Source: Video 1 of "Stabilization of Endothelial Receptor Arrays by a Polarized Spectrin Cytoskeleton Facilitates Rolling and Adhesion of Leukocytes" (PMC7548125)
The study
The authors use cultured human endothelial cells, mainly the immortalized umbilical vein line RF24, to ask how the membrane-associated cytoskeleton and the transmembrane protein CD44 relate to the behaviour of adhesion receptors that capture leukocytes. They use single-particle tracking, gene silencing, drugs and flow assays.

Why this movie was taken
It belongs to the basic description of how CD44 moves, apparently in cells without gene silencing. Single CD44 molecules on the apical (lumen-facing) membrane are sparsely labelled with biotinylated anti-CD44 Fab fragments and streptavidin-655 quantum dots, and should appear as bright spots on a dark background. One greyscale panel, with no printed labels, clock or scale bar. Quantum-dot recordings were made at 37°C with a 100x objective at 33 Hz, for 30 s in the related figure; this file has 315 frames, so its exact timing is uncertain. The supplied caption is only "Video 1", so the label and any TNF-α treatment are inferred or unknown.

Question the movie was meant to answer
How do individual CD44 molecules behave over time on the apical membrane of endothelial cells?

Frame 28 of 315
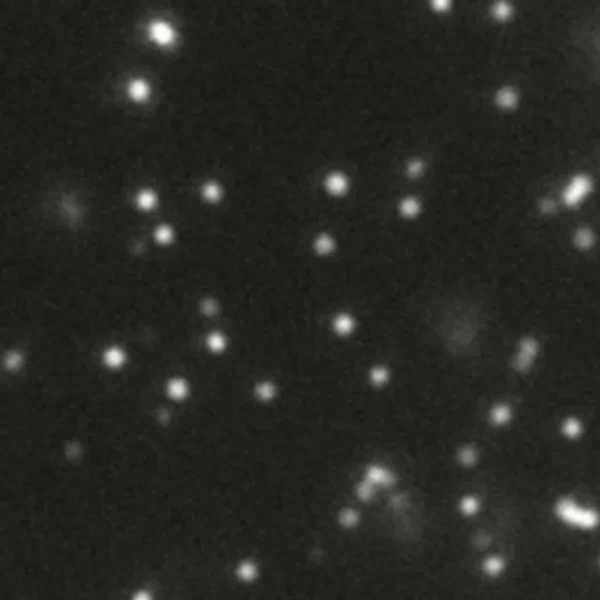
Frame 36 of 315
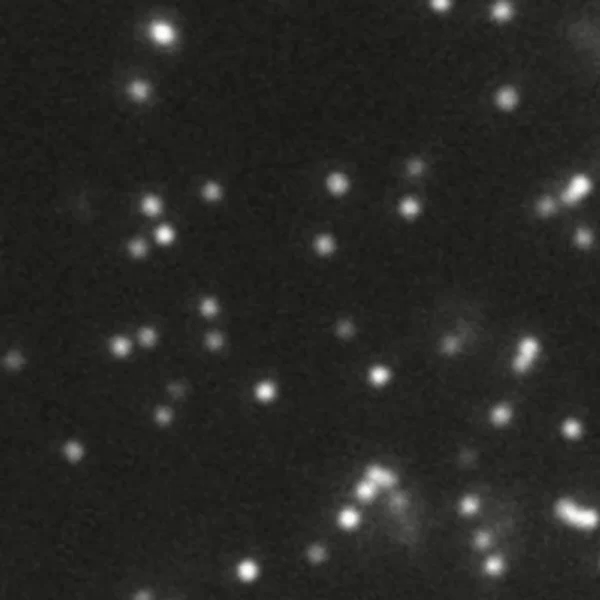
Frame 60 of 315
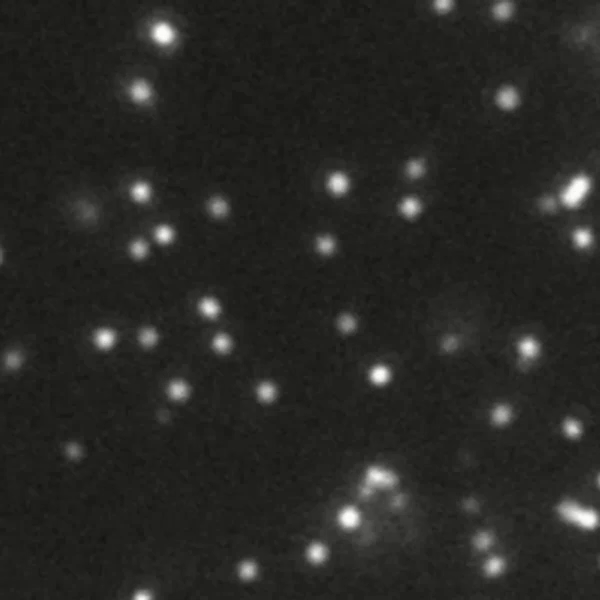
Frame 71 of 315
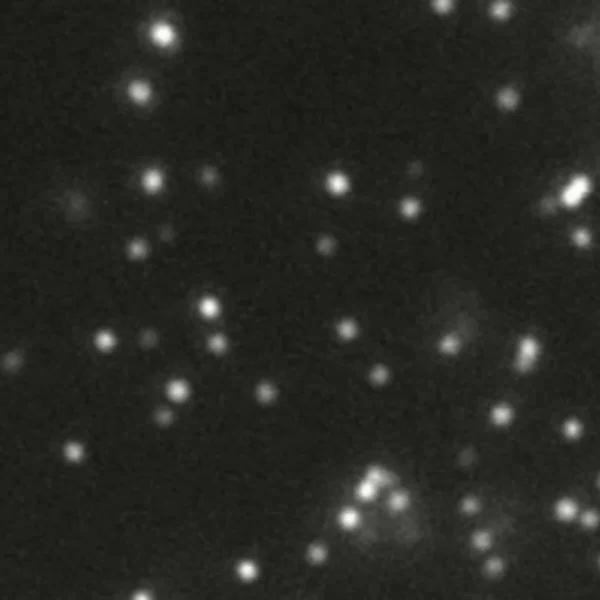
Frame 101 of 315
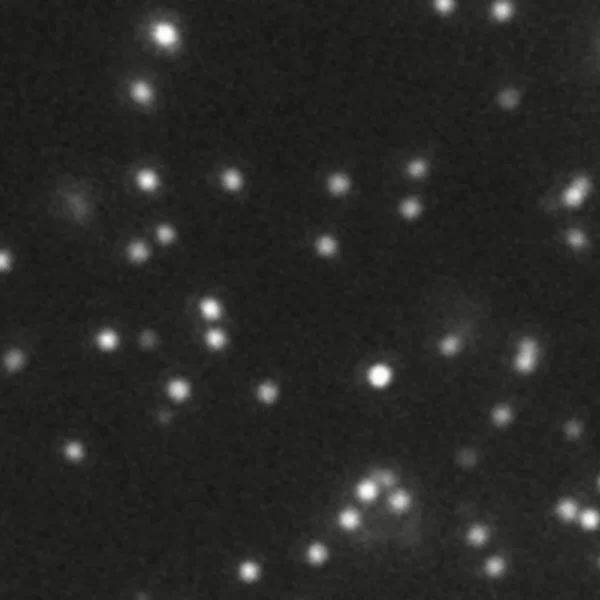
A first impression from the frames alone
Neighbouring CD44 molecules seem to be released at nearly the same time. Seen: the trio-top receptor starts moving after about frame 52 and its right-hand neighbour, about three spot widths away, after about frame 55. Both are mobile until roughly frames 84-96 and both are still at about 97-136. The lower member of the vertical pair also shifts by frame 76. The lower two trio members do not jump, so stage drift does not explain it. Inference: a local cortical change, such as actin turnover opening several corrals, could release neighbours together, whereas independent tethers would unbind at unrelated times. Later events agree only partly: both upper receptors move around frames 185-198, but only one moves at 243-250. With so few events, chance remains a strong alternative.

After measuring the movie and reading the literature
Two neighbouring receptors loosened together once, probably chance
Two labelled CD44 molecules about one micrometre apart on an endothelial cell started and stopped wandering at nearly the same times once, but only 1 of the second molecule's 5 wandering spells matched in this way, which is about what chance would give.

Not tested, and not testable here: whether the cytoskeleton caused anything, since no actin or spectrin is labelled. The statistical test of joint release came out against the claim.

CD44 on the endothelial surface alternates between being held and wandering. If a patch of cortex gave way, neighbours should be let go together. One such event is seen. After drift removal, the upper-left receptor starts wandering at about frame 51 and its right-hand neighbour at about 53; they settle at about 90 and 96, roughly 1.1 micrometres apart (scale inferred). Two receptors just below hardly move, so the field did not shift. The third named molecule fails: it hops at about 48 and back at about 74, still in between. A dim spot also wanders then, but its start cannot be dated.

The match does not recur. It covers 1 of the neighbour's 5 wandering spells. Over the movie the two molecules are nearly uncorrelated (phi 0.12, p=0.29), slightly negative after frame 130. A matching start alone arises in 33% of random time shifts; start and end together in 11%, before allowing for choosing this pair.

Neighbours across the cell show no reliable coupling: 35 coincident jumps against 29 expected (p=0.11), and 7 against 4.7 in Video 2's left panel (p=0.19). Speeds of neighbours are no more correlated than those of distant pairs in three panels (p 0.85, 0.18, 0.86). The test finds planted sharing of 25% in 94% of runs, but of 10% in only 39%, so weak coupling could be missed.

One result points the other way. Five mobile molecules in the upper left are positively correlated in 9 of 10 pairs (mean 0.16, p=0.009; p 0.02-0.06 at other thresholds). I chose this group after seeing the data; for its three sharp, full-length tracks p is 0.33. Small shifts also coincide among neighbours (p=0.03), though more so among distant molecules, which suggests leftover whole-field motion.

The paper cites this video for long immobilization broken by short bursts and plots it molecule by molecule (Figs 1D-E, 4A-B, S1, S4). I saw no synchrony test. The nearest study opened links endothelial CD36 mobility to local actin (PMC13496012), but the passages read do not test simultaneous release.

Conclusion: a real coincidence in one event in one cell, best explained by independent switching (about 75%, inferred). A local cortical event remains possible. Deciding it needs many cells and a live spectrin or actin label.

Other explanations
Local cortical or membrane event freeing a group, about 16%. For: matched start and stop in one event; the dim blob moving then; the post hoc upper-left correlation (p=0.009). Against: tracks 11 and 14, just below, hardly move; track 19 is off in time; 6 and 8 diverge later; nothing similar in neighbours elsewhere or in Video 2. Mechanism untested.
Shared mechanical displacement (ruffle, focus), about 5%. Against: lag-1 step correlations in the event are -0.21 and -0.11 for 6-8. For: at lag 5, on overlapping steps, some pairs reach 0.53 (6-19, x) and -0.61/-0.63 (8-43, 8-19, x); signs are mixed and not tested for significance.
Tracking swap or blinking, about 4%. Track 6 is faint or missing at 62-65, so part of its path is interpolated, but the spots are well separated on both sides.

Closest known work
PMC7548125 (opened): same movie; individual switching reported, neighbour synchrony not tested.
PMC13496012 (opened, passages): nearest method. CD36 single molecules in endothelial cells imaged with actin speckles; mobility type of each tracklet regressed on local actin properties, with negative coupling to speckle displacement. It links mobility to local actin but the passages do not test simultaneous switching of neighbours; receptor differs.
PMC5500227 (opened, passages): Kv channels transiently confined by permeable actin fences under live super-resolution.
PMC4327415 (opened, passages): actin severing increases B-cell receptor switching to a fast state, cell-wide.
PMC4484492 (abstract only): cortical actin confines lipids.
Left as new: only the suggestion that neighbouring CD44 are released together, which these data do not support.

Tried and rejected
Stage drift (removed). Membrane sliding (no positive lag-1 step correlation of 6 and 8). Track 19 as third participant (wrong times). Two distant molecules, 5 and 33 (323 px apart), reach phi 0.73, p=0.00, only because both move near the end, showing how easily sparse bouts coincide. All nine mobile molecules together: mean phi -0.02, p=0.71. The first jump-test run failed on a script error and was rerun. The first planting test (92.5%) added events on top of real data; it was replaced by one starting from independent tracks. Close doublets were excluded because centroids mix when they blink.

